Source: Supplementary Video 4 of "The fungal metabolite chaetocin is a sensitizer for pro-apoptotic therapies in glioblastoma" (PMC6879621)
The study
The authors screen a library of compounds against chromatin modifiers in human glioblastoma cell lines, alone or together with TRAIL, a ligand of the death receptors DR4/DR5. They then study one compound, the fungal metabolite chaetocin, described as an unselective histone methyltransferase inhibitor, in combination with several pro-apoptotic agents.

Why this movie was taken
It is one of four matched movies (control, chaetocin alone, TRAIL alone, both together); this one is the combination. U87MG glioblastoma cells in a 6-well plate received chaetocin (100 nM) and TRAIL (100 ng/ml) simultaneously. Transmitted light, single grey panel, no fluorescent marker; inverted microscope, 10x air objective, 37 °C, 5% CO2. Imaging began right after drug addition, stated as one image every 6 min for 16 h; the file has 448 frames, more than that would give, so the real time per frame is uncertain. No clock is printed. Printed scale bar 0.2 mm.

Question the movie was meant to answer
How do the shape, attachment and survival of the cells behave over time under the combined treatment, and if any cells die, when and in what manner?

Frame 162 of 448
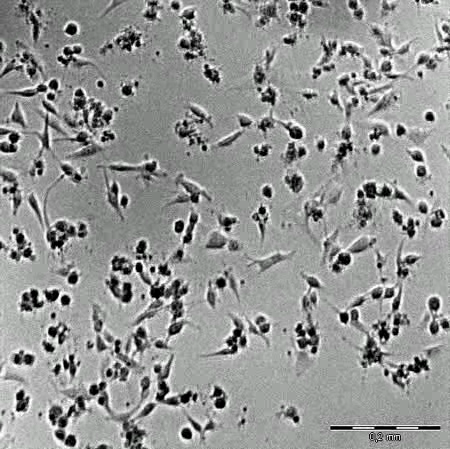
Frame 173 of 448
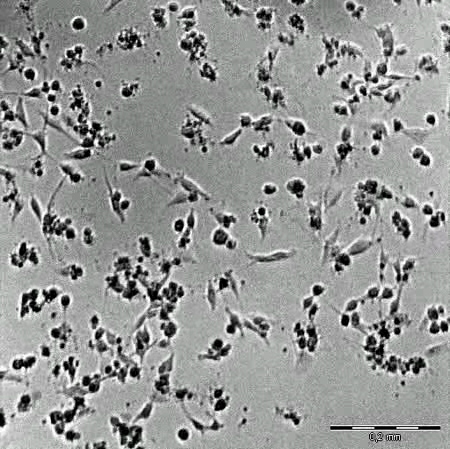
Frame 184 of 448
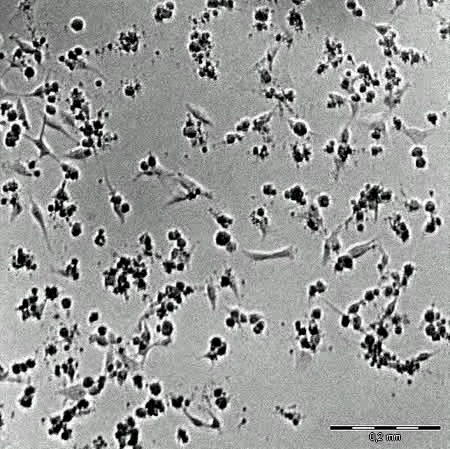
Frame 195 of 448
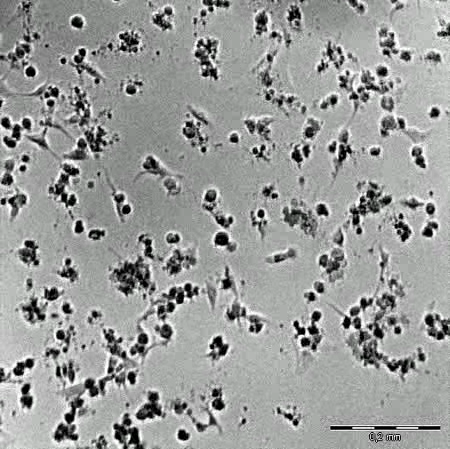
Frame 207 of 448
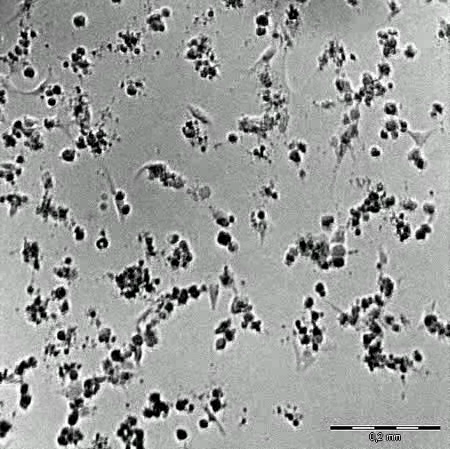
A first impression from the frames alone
One cell stays round for about six hours before it lobes. Seen: the polygonal cell rounds by about frame 169, remains one undivided ball (angular around 218-223), and becomes lobed only near 352. Most neighbours go from retraction to lobes within minutes to an hour or so. Established: ordinary mitosis lasts about an hour, and apoptotic blebbing needs active actomyosin. Inference: detachment and blebbing may be separable, through a long mitotic arrest, early adhesion loss, partial caspase activation held by XIAP, or contractile failure. One cell only.

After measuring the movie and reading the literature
Dying cell stays compact for hours, then balloons
One drug-treated brain tumour cell collapsed into a compact ball that grew almost still and broke up only hours later, swelling and growing a clear balloon, which looks more like the late bursting of an already dying cell than a postponed start of its death.

No marker in this movie shows when the cell committed to death or lost its membrane, so what follows about cause is inference, and it concerns one cell.

A large flat cell just above the field centre collapses at frames 159-162 and is a compact ball by about 169. It keeps a mostly solid outline until about 340, lobes clearly at 340-357, and carries a transparent balloon to the end. If the file spans 16 h, as Fig. 1e suggests, the interval is about 6.5 h; the clock is uncertain because the file is a blended resampling of about 299 images.

Two parts of the description need correcting. The ball is not featureless: while it shrinks by about 30% and darkens, it becomes four-cornered at about 199-227 and then shows an internal seam. That is compatible with coarse blebbing soon after rounding, though solidity barely changes and fine blebs cannot be resolved. And the neighbours are not uniformly quick: six of seven hand-read cells stayed compact for about 54 to 130 frames, though the choice of isolated balls favours long cases.

The late event looks less like apoptosis finally starting than like a corpse bursting. Motion falls from about 21 to about 7 units, near background. The body swells by about 19% before lobing, loses darkness and balloons. The treatment kills through caspases at population level, with about 69% early and 16.5% late apoptotic cells at 24 h (Fig. 2), so both a long intact stage and later permeability are expected.

Several measurements limit this. Ballooning was clear in none of five other followable isolated balls in this movie and in one of about eleven with FasL. That FasL cell repeats the order of collapse, ball, paling and cap, but its motion does not decline cleanly. The motion gap from round cells under chaetocin alone is narrow. Control and TRAIL-alone balls were not inspected individually. A caspase stall or an early mitotic arrest therefore keeps some probability; chaetocin raises U87 G2/M from 20% to 29%.

The paper reports blebbing, shrinkage and apoptotic bodies with counts, not single-cell delays or ballooning. Separability of blebbing from death is known from non-cleavable ROCK1, and ballooning after apoptosis from DFNA5. What remains is one long example of known biology. A dye-entry marker with a caspase reporter would settle when the ball died.

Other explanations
(1) A true stall between detachment and apoptotic execution (partial caspase activity, XIAP, failed contractility), 0.17. For: mostly solid outline to about 340; late burst of motion (26); other balls stay compact for hours without ballooning. Against: early condensation, near stillness, and swelling rather than contraction before the burst. Untested: no single-cell caspase or XIAP data.

(2) Mitotic rounding or long arrest followed by death, 0.10. For: the ball is large (about 147 px against about 92-130 px for many other round bodies); Suppl. Fig. 8a shows U87 G2/M 20% to 29% after 24 h chaetocin. Against: 30% shrinkage, no division, fall to near stillness. The phase before about 195 cannot be excluded without a DNA marker.

(3) Identity swap or artefact, 0.05. Against: full-rate continuity, no cuts or duplicate frames. Blending softens events by 1-2 frames only.

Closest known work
Nearest opened: PMC5216131 (passages). Caspase-3 cleavage of DFNA5/GSDME drives secondary necrosis with ballooning after blebbing. Same: apoptotic start, then balloon. Differs: mainly macrophages and 293T cells; recorded over a few hours. Left as new: only that one U87 cell under chaetocin plus TRAIL spent about 6.5 h (nominal) as a compact ball before ballooning.

PMC8087448 (passages): cells with non-cleavable ROCK1 die under TNF plus cycloheximide without forceful contraction or blebbing, so separability of blebbing from death is already established. Differs: engineered fibroblasts.

PMC6288192 (passages): GSDME does not limit disassembly in Jurkat or THP-1 cells. PMC12401683 (passages): uncleared corpses proceed to secondary necrosis; NINJ1. PMC10657445 (not opened, abstract): NINJ1 acts after metabolic death. PMC10333076 and PMC6813365 (not opened, abstracts): chaetocin causes M or G2/M arrest in other tumour cells.

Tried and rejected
Automated round-body tracking as a delay census: contacts break tracks and it misses the target before frame 259. A check follower: 3 of 14 FasL picks and 7 of 12 main-movie picks drifted, duplicated or merged into clusters and were not counted. One comparison region and one chaetocin background region contained moving material and were dropped. A literal 6 min per real image was not adopted because Fig. 1e fits a 16 h span. Bimodality of delays could not be tested: too few cleanly isolated cells. Quiescence as a repeatable step was tested on the FasL repeat and did not hold cleanly.

